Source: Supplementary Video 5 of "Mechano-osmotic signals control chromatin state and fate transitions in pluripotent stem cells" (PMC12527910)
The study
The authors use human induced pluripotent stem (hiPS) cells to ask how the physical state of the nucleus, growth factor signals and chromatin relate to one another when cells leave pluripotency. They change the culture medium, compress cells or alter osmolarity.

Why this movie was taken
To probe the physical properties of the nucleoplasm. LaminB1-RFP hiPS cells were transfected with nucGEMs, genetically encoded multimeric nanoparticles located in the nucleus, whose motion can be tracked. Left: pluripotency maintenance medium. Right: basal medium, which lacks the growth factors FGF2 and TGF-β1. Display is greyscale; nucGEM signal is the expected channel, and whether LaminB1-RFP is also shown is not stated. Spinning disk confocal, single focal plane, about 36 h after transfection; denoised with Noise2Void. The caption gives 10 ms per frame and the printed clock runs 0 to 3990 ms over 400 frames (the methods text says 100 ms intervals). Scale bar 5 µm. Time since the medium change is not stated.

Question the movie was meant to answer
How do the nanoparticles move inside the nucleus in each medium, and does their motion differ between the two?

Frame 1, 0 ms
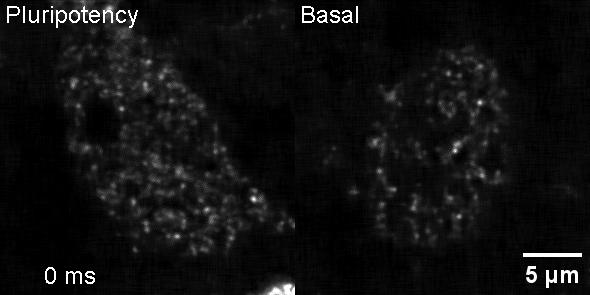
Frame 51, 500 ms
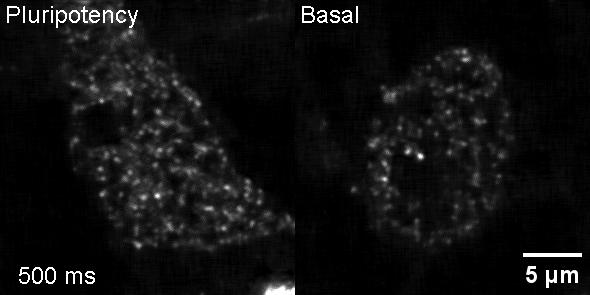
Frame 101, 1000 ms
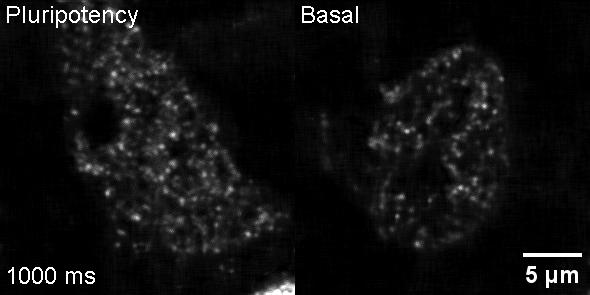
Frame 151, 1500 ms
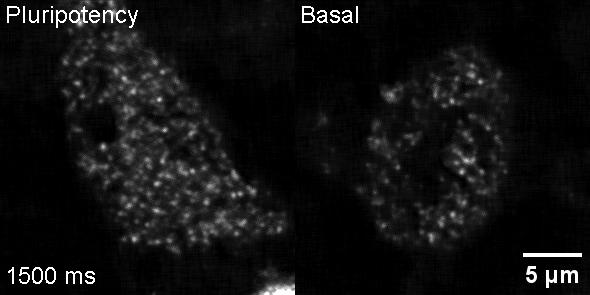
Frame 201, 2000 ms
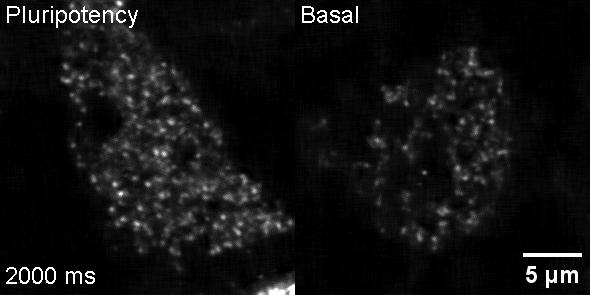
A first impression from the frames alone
The pluripotency territory is angular, tapers to a corner and leaves the field, unlike a typical nucleus. Seen: particles fill a large wedge with a pointed end, around a smooth round void near one border. The basal territory is a closed oval. Known: lamin-outlined hiPS nuclei in this study are rounded. Inference: this may be a deformed nucleus, or a cell with particles in cytoplasm (mitosis, envelope rupture, or incomplete import), whose round voids could be vacuoles, droplets or even other organelles. If so, the two panels do not compare the same compartment.

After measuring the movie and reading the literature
Left-hand "nucleus" may be a whole cell
In one published example movie of nuclear tracer particles, the single cell shown on the left has a particle-filled area that tapers to a point and holds smooth round holes, so it could be a squeezed nucleus or particles spread through a cell, and the movie alone cannot say which.

The test that would settle this, LaminB1-RFP or DNA in the same cell and plane, cannot be run: the movie is one greyscale channel. What follows concerns one cell.

The left panel is meant to show tracer particles diffusing inside a nucleus. The first reader noticed that the particle-filled area does not look like one. The shape is real: averaging 400 frames gives a stable wedge, open at the top of the panel and tapering on the right from 7.6 to 0.6 um across just before the panel edge. That tip (74-82 deg) is sharper than all 20 lamin contours I segmented (102-147 deg). But only one of those 20 nuclei was in pluripotency medium. And apart from the tip the wedge is not unusual: its other corners (140 deg) match the Basal oval (142 deg), and its solidity and area fall within the lamin range. 'Angular' should therefore be trimmed to 'tapered'.

The wedge contains two or three voids, not one. The largest is smoothly round, 3.4 um across, close to the border and nearly as dark as background (0.06 of the interior). The Basal hole, likely a nucleolus, is irregular and less empty (0.22).

Which compartment is this? By eye, cells in this culture are polygons with tapering corners, while lamin contours are ovals or blunt teardrops, and there is little haze on the flanks. These points favour particles spread through a cell. Against that, a cell should show a nuclear hole, and the largest hole (8.9 um2) is far smaller than any nucleus segmented, unless the plane misses the nucleus or both compartments carry particles. A dim band with rare particles below the wedge could be cytoplasm outside a nucleus. Video 3 shows cavities and blebs denting nuclei. I put the cell-filling reading at 45% and the deformed nucleus at 43%: effectively undecided.

Motion does not decide. Image correlation gives the same spreading in both panels (0.0373±0.0025 and 0.0363±0.0063 um2 per frame). This crude measure on denoised, crowded images neither tests the paper's tracking nor identifies a compartment, though it gives no support for two different compartments.

The text passages and figures I read do not discuss the shape. The paper's example tracks form a closed oval, and its statistics pool 260 and 370 cells, so nothing here bears on its conclusions. Leakage of nuclear-targeted cargo is familiar biology and was not tested. The result is a modest caution about one example cell.

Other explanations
1. Deformed interphase nucleus, voids = nucleoli or an indenting cavity/neighbour: about 43%, almost equal. FOR: caption and probe; no nuclear-sized hole; dim outside band; corners, solidity and area within the lamin range; mobility like the Basal oval; Video 3 shows cavities and blebs denting nuclei, described in the paper; rounded dark holes of similar scale inside cells of Video 6, probably nucleoli. AGAINST: tip sharper than 20 of 20 lamin contours; V1 smooth and nearly empty. 
2. Mitotic cell: about 5%. AGAINST: tapered, no plate-shaped exclusion zone. 
3. Overlapping or adjoining territories: about 5%. FOR: brightness step of about 28 to 50 above V1. AGAINST: one continuous outline below V1. 
4. Denoising or crop artefact: under 2%. The tile-like step near y=100 affects dim background, not the outline; the taper is inside the panel. 
Mobility cannot separate these: no known cytoplasmic nucGEM reference exists in the movies.

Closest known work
Nearest opened: PMC12527910 (source). Same line, probe and movie; reports slower, more confined nucGEMs in basal medium; does not discuss compartment or shape in Video 5. ED Fig. 2i (NLS-GFP in angular territories) is the closest image, with another probe and question. What is left as new: only the remark that this one example has an atypical outline and an unproven compartment. 
PMC11245105 (opened at passages): 50-nm GEMs; cites the nucGEM preprint (Szoradi et al. 2021), which was not found in the collection; nothing on nucGEMs filling a cell in the passages read. PMC12356907 (opened at passages): nucleus/cytoplasm density; no GEM hits. PMC9617480 (not opened, abstract): lamin C at nuclear envelope ruptures. PMC7685229: tried, not in the open collection. Escape of nuclear-targeted cargo at mitosis or rupture is established knowledge, not tested here. No paper re-examining this movie was found; searches were limited.

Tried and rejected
Bulk mobility by spatio-temporal image correlation: spread per frame 0.0373±0.0025 um2 (Pluripotency) and 0.0363±0.0063 (Basal); no difference detected, and the tip (0.0369±0.0057) is like the middle (0.0345±0.0028). Correlation does broaden with lag, and persistent side foci of the Basal cell are picked up, so the method sees motion and stasis; but crowded, denoised spots and axial turnover bias it, so it is not a test of the paper's tracking. D is about 1.8 um2/s at 10 ms or 0.18 at 100 ms; the second is nearer the plotted D_eff, only a hint about frame interval. 
Nearest-spot linking rejected: 0.34 linked against 0.11-0.15 by chance. 
Absolute sizes across movies rejected as a discriminator: 146-381 um2 in Video 2, 47-124 um2 in Video 4, some contours partial. 
Video 7 contours were rough (one spur gave 43 deg) and were not used. Angles at the Basal bright foci discarded.

